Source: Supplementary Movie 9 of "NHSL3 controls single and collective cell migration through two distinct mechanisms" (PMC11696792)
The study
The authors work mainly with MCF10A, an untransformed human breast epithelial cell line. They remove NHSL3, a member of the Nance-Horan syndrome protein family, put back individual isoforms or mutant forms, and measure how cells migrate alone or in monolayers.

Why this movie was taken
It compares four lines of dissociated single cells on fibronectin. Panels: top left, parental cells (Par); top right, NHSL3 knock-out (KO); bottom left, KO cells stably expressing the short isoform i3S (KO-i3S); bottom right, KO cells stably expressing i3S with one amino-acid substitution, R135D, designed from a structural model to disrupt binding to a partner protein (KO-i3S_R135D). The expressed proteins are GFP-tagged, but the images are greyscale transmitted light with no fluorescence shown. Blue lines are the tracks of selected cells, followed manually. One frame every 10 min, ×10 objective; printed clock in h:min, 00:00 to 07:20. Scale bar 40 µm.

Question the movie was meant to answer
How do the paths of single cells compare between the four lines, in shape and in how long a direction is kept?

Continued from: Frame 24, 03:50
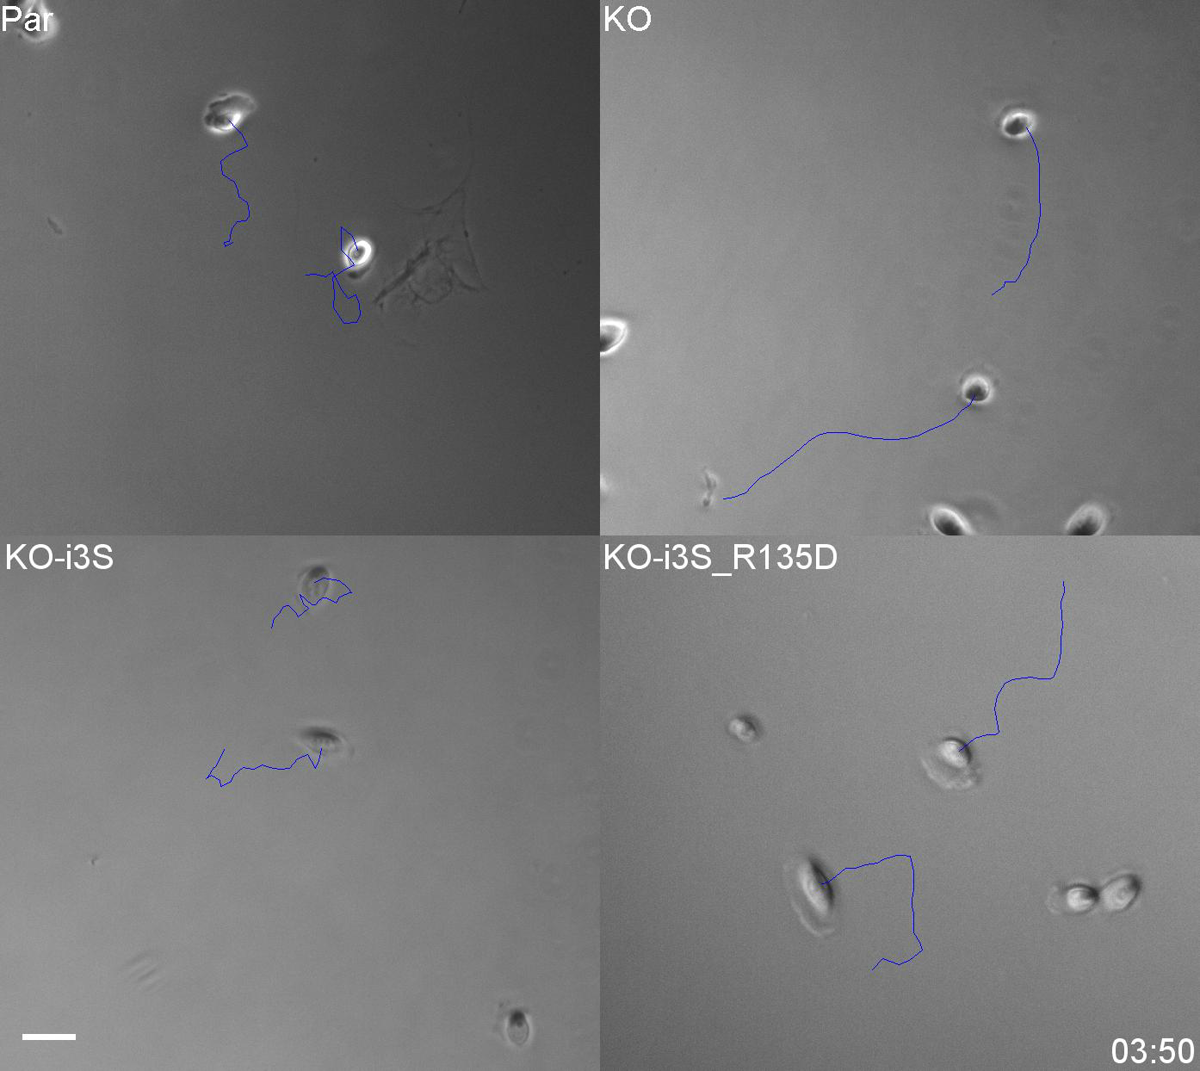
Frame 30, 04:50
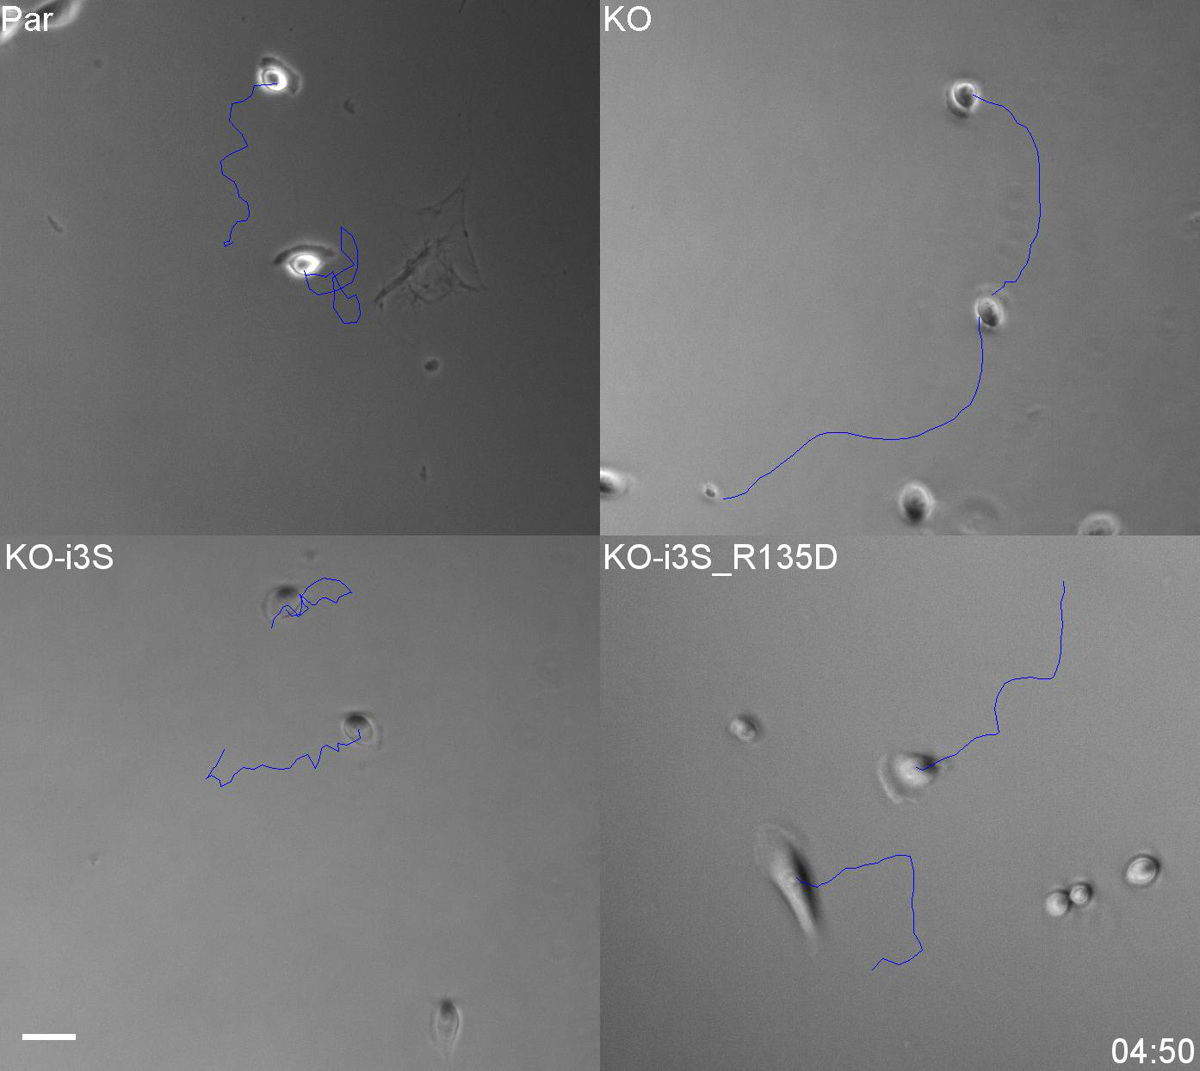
The right parental cell turns steadily because its front keeps travelling around its edge in one direction, from below the body to the flank and then to the opposite side. The body follows in an arc, covering about 75 µm for just over 40 µm of net displacement. It passes very near the flattened neighbour, but its front was already rotating, and that neighbour has stayed unchanged for nearly 5 h, so contact is not needed to explain the turn. The left parental cell zigzags.

Both knock-out cells cover about 50–60 µm in smooth arcs, with no abrupt change of course. The upper i3S cell instead recrosses its early path near its starting point, and the lower one zigzags forward, so i3S again resembles parental more than knock-out.

The upper R135D cell runs nearly straight even though it largely loses its crescent at 04:40; a new one grows on the same leading side by 04:50, so its polarity outlasts the sheet. The lower one slows, elongates and repolarises along its long axis, with a fan-shaped front and tapered tail.

Two untracked R135D cells that arrived separately and first met around 02:10 stretch a bridge, part by 04:30 and round up. By 04:50 two smaller round bodies replace one of them, probably daughters of a division. The bridge therefore looks like a cell–cell adhesion made on contact, not a leftover of an earlier division within the movie.

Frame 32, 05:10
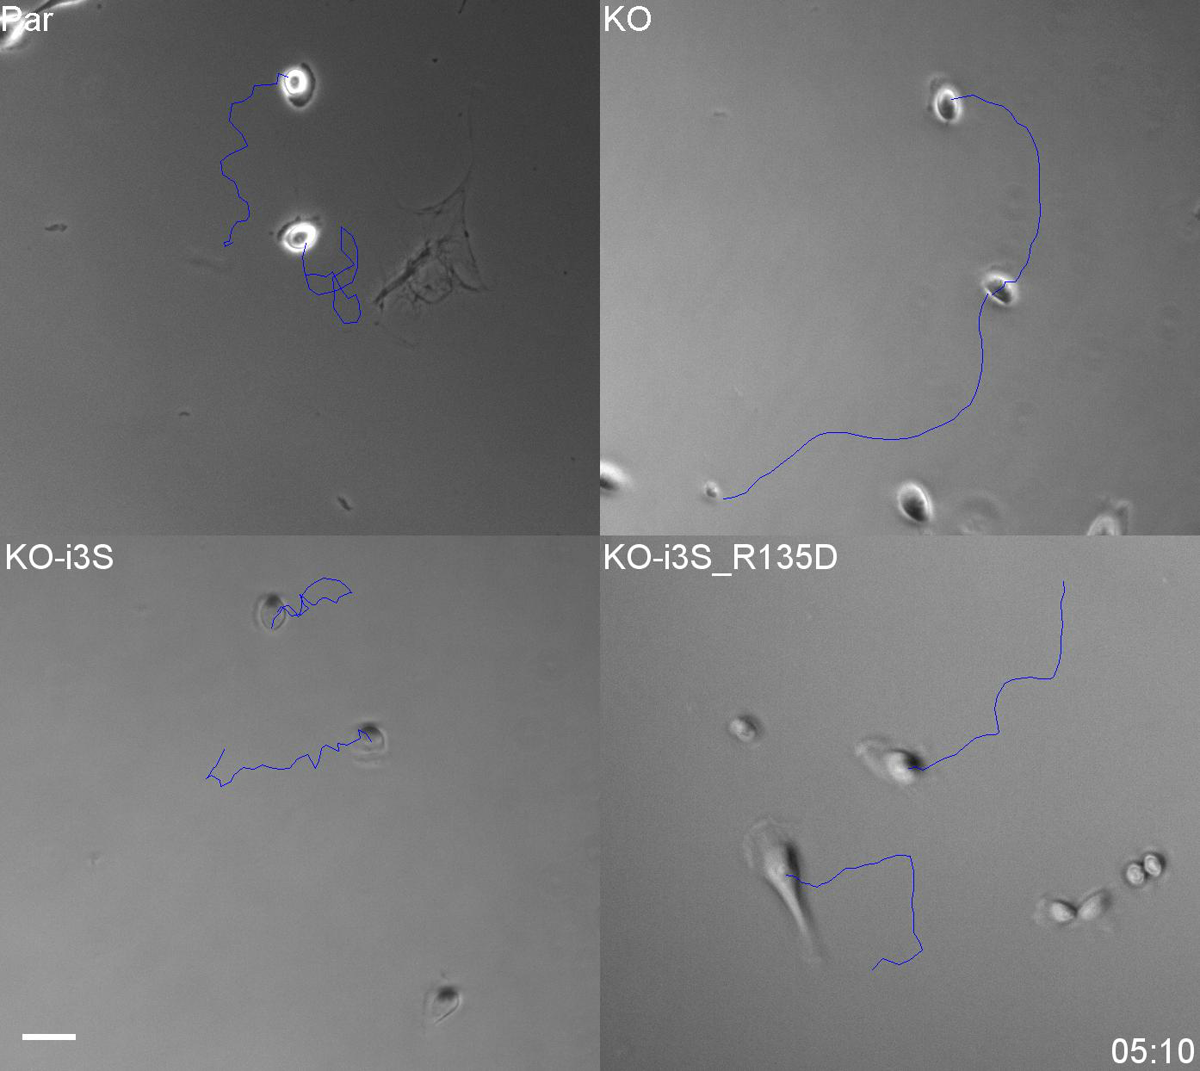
Two neighbouring R135D cells have now divided within about 20–30 min of each other. The first pair of small round bodies flattens and puts out thin sheets while still touching, which strengthens the reading that they are daughters re-adhering after mitosis. The nearby partner stays rounded at 05:00 and is two smaller bodies by 05:10. The close timing does not show that the two mothers were sisters: they came from different places and met only around 02:10, so coincidence or a shared cell-cycle stage in the culture is enough to explain it.

The upper R135D cell's crescent turns ragged, then narrows to one lobe on its flank as the body slows to roughly 10 µm; a turn may follow. The lower one keeps its fan and tail but gains only about 8–12 µm, possibly held back by rear adhesion.

The right parental cell advances about 21 µm straight behind its sheet, which then shrinks. Both knock-out cells keep bending smoothly, over about 15 and 20 µm. The upper i3S cell is back near its starting point after five hours of travel, with almost no net displacement.

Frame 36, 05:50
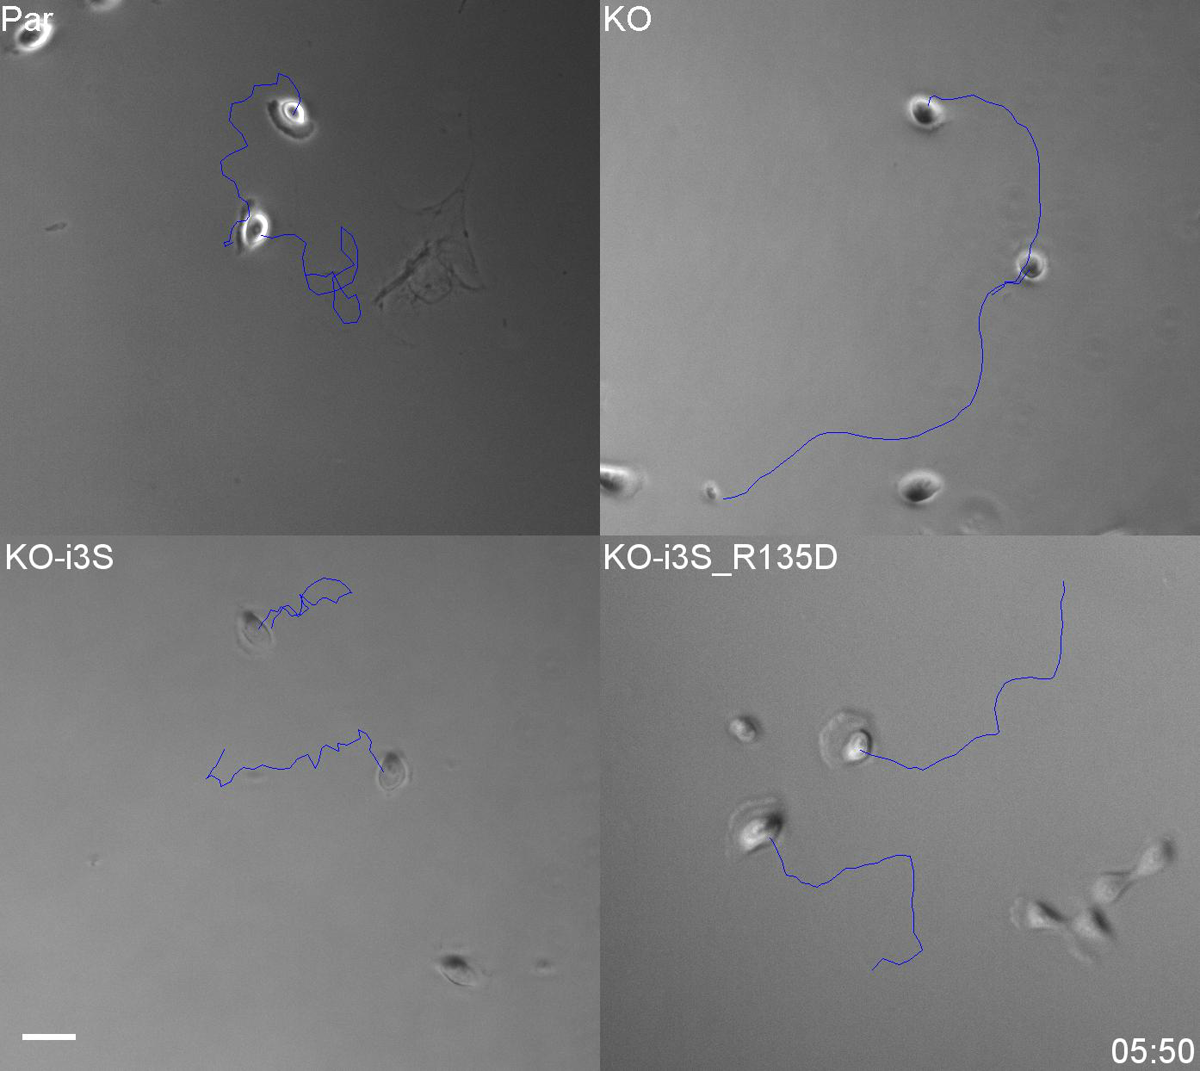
The lower R135D cell frees its rear. Its long tail is still stretched at 05:20, much shorter at 05:30 and gone by 05:40. The body surges about 30 µm as it shortens, then pauses with a crescent front, supporting the idea that rear adhesion held it back until contraction won. The upper R135D cell turns about 40° toward its flank lobe, as suspected, and the lobe spreads into a broad crescent.

The right parental cell loses its front, compacts by 05:20, then builds a new sheet on its flank and travels about 35 µm that way, so here collapse and repolarisation, not a travelling front, make the turn. The left parental cell doubles back behind its sheet.

The lower i3S cell swings sharply off its long course, then holds the new heading. Abrupt turns also occur without NHSL3: the upper knock-out cell changes course by about 110° near 05:40, its sharpest turn so far. The lower one also bends strongly, and it does so exactly where it reaches the upper cell's starting point, then retraces that cell's early course, including its small kink.

Both R135D daughter pairs spread and touch each other from 05:20, making a chain of four. The second pair draws apart but stays joined by a narrow bridge, possibly an unsevered midbody link.

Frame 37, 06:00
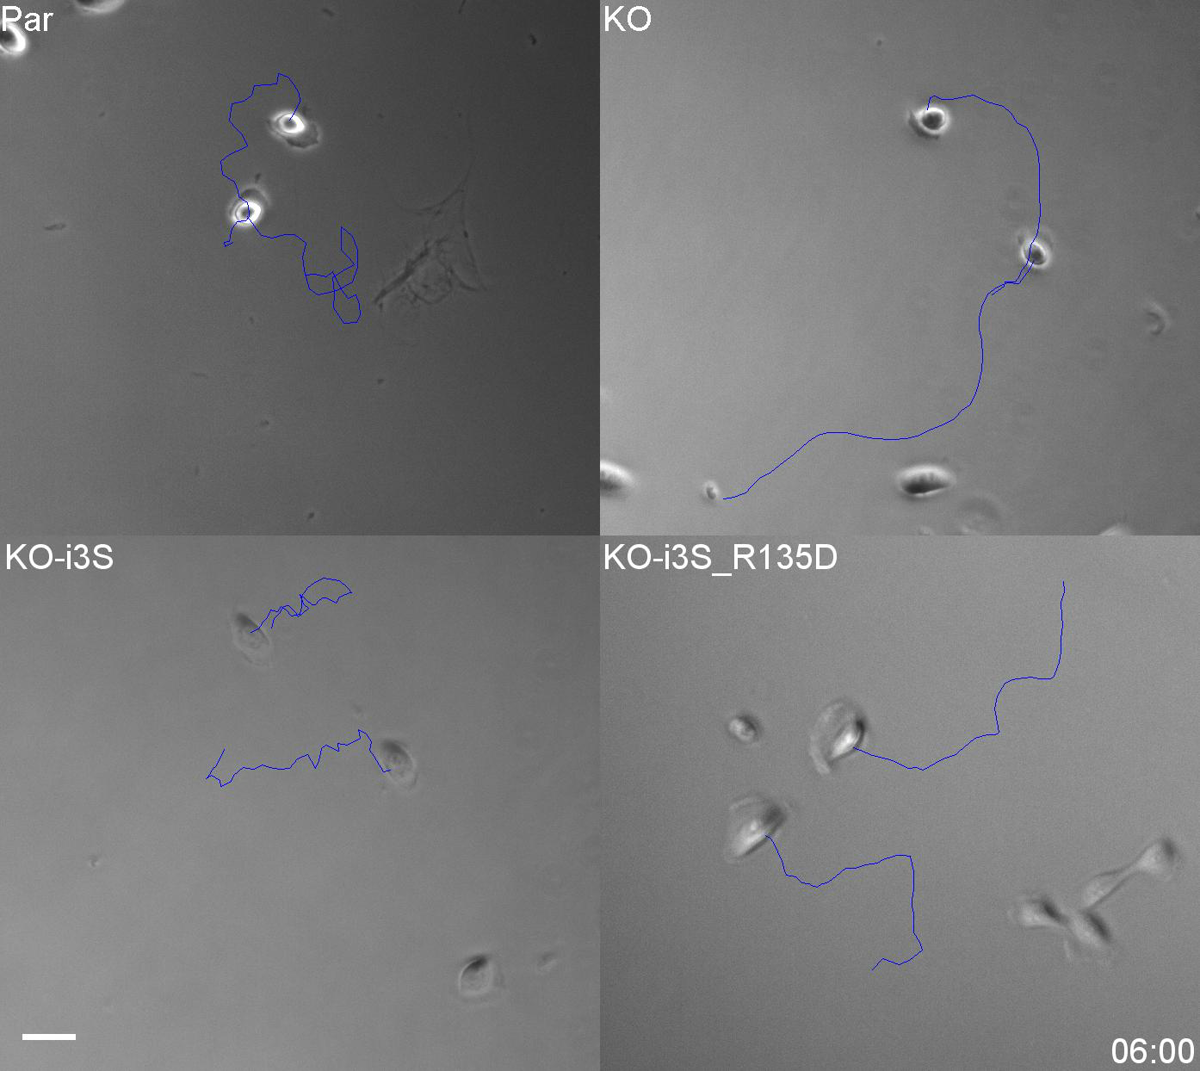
The two parental cells steer again by moving their fronts. The right cell's sheet swings from its flank to the far side, and the body turns after it, travelling about 15 µm in one step onto ground the left cell crossed earlier. The left cell keeps doubling back for about 4–9 µm as its sheet shifts to the opposite flank.

The lower knock-out cell advances about 10 µm along almost the same line the upper one took at the start. It could be following matrix left behind, since isolated MDCK epithelial cells leave fibronectin- and laminin-containing footprints that bias later movement [PMC8257581], but one overlap may be chance. The upper knock-out cell, after its sharp turn, makes only a short step on the new course.

Both R135D cells slow to about 3–8 µm. The upper one's crescent is replaced by a narrower sheet drawn out crosswise, perhaps a new competition between its two ends.

The lower i3S cell bends off its recent heading; the upper creeps onward. The second R135D daughter pair remains bridged, with one partner more stretched.

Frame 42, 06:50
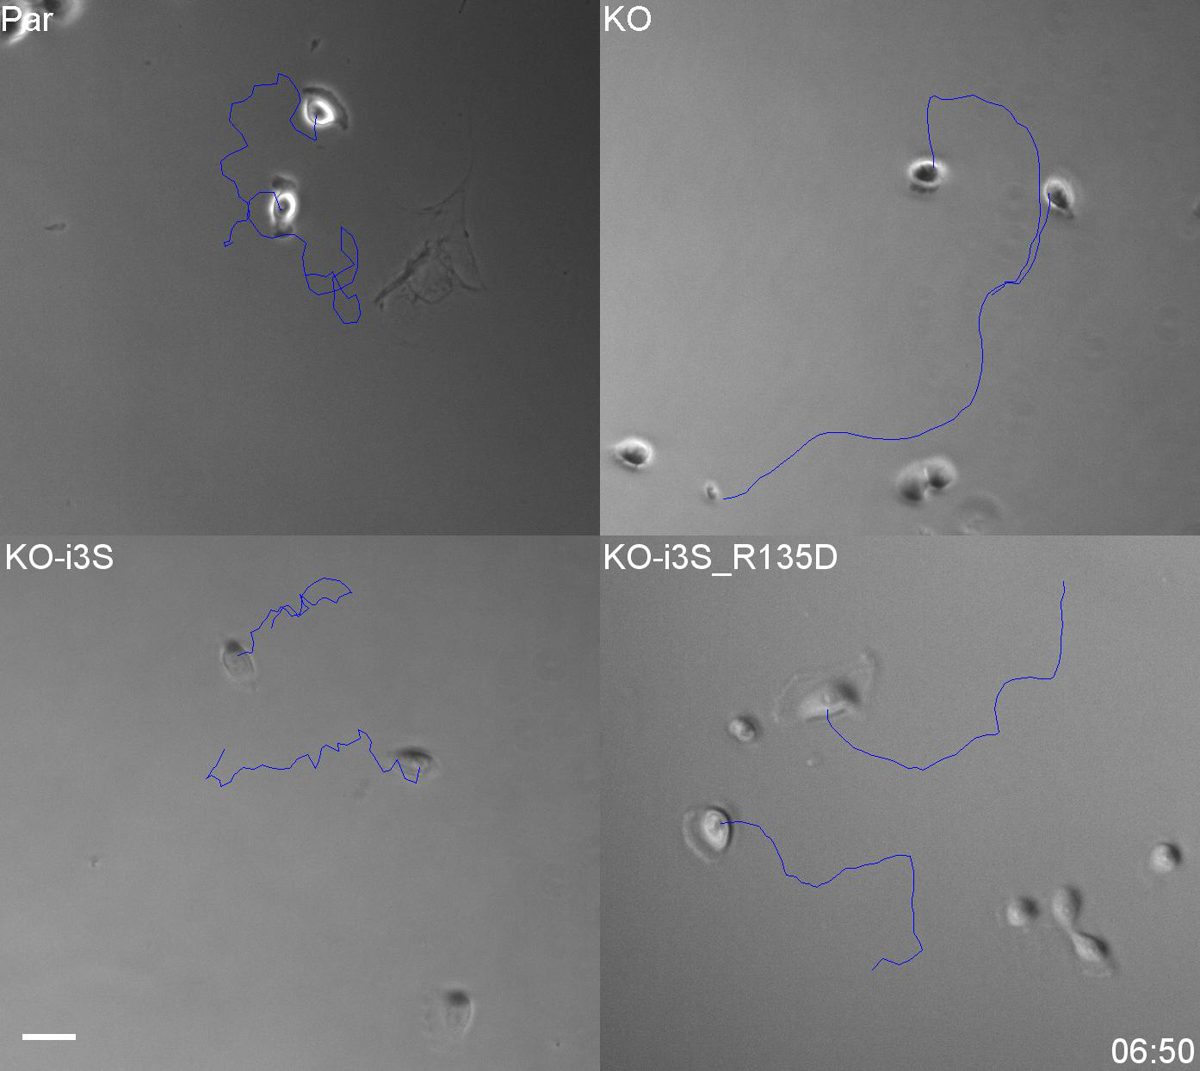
The persistence contrast sharpens over this interval. After its sharp hook, the upper knock-out cell moves almost straight for about 40 µm. The lower covers a similar distance beside the upper cell's old track, then drifts roughly 10 µm off it; a matrix trail could guide it, but not tightly.

The right parental cell again moves its sheet around its edge, from above to the flank and then below, so the body arcs; by 06:50 thin sheets lie at opposite ends, probably competing. The left one loses its sheet by 06:30, then repolarises and turns back. Both i3S cells creep on in short, kinked steps.

The upper R135D cell's drawn-out front yields no single winning end: it becomes one very wide sheet, and the body curves smoothly, resembling knock-out more than i3S. The lower R135D cell also moves smoothly.

An untracked knock-out cell rounds and divides by 06:40. The bridged R135D daughters separate by 06:10; one now seems joined to a cell from the other pair.

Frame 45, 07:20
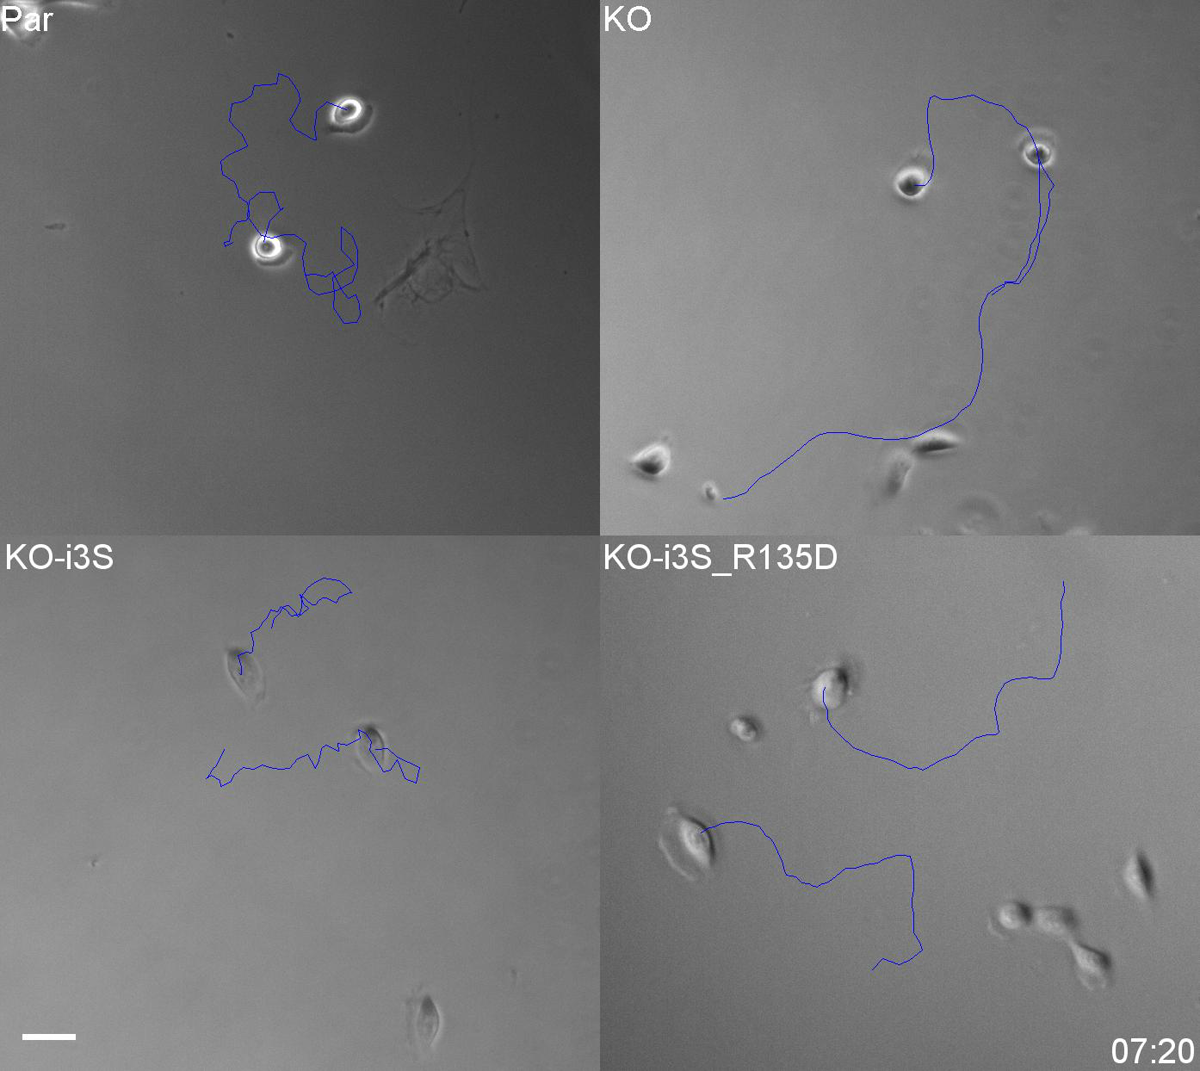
The right parental cell settles the competition between its two ends. It is drawn out between opposing sheets at 07:00, then the upper sheet vanishes, the lower one enlarges, and the body turns back about 32 µm. The left cell turns aside as its sheet travels around its edge.

The lower i3S cell doubles back about 35 µm over its path. In contrast, the lower R135D cell largely loses its lamellipodium at 07:00, yet regrows it on the same side and keeps a gently curving course, so its polarity outlasts the sheet. The upper R135D cell's front collapses by 07:20, without a turn so far. The lower knock-out cell rejoins the upper cell's old track, consistent with trail guidance; the upper one ends with a sharp bend.

Over 7 h, smooth paths in knock-out and R135D cells contrast with kinked parental and i3S ones. This suggests that NHSL3 shortens persistence, that i3S suffices, and that R135D loses this activity, probably through impaired partner binding. Two cells per line only illustrate this.

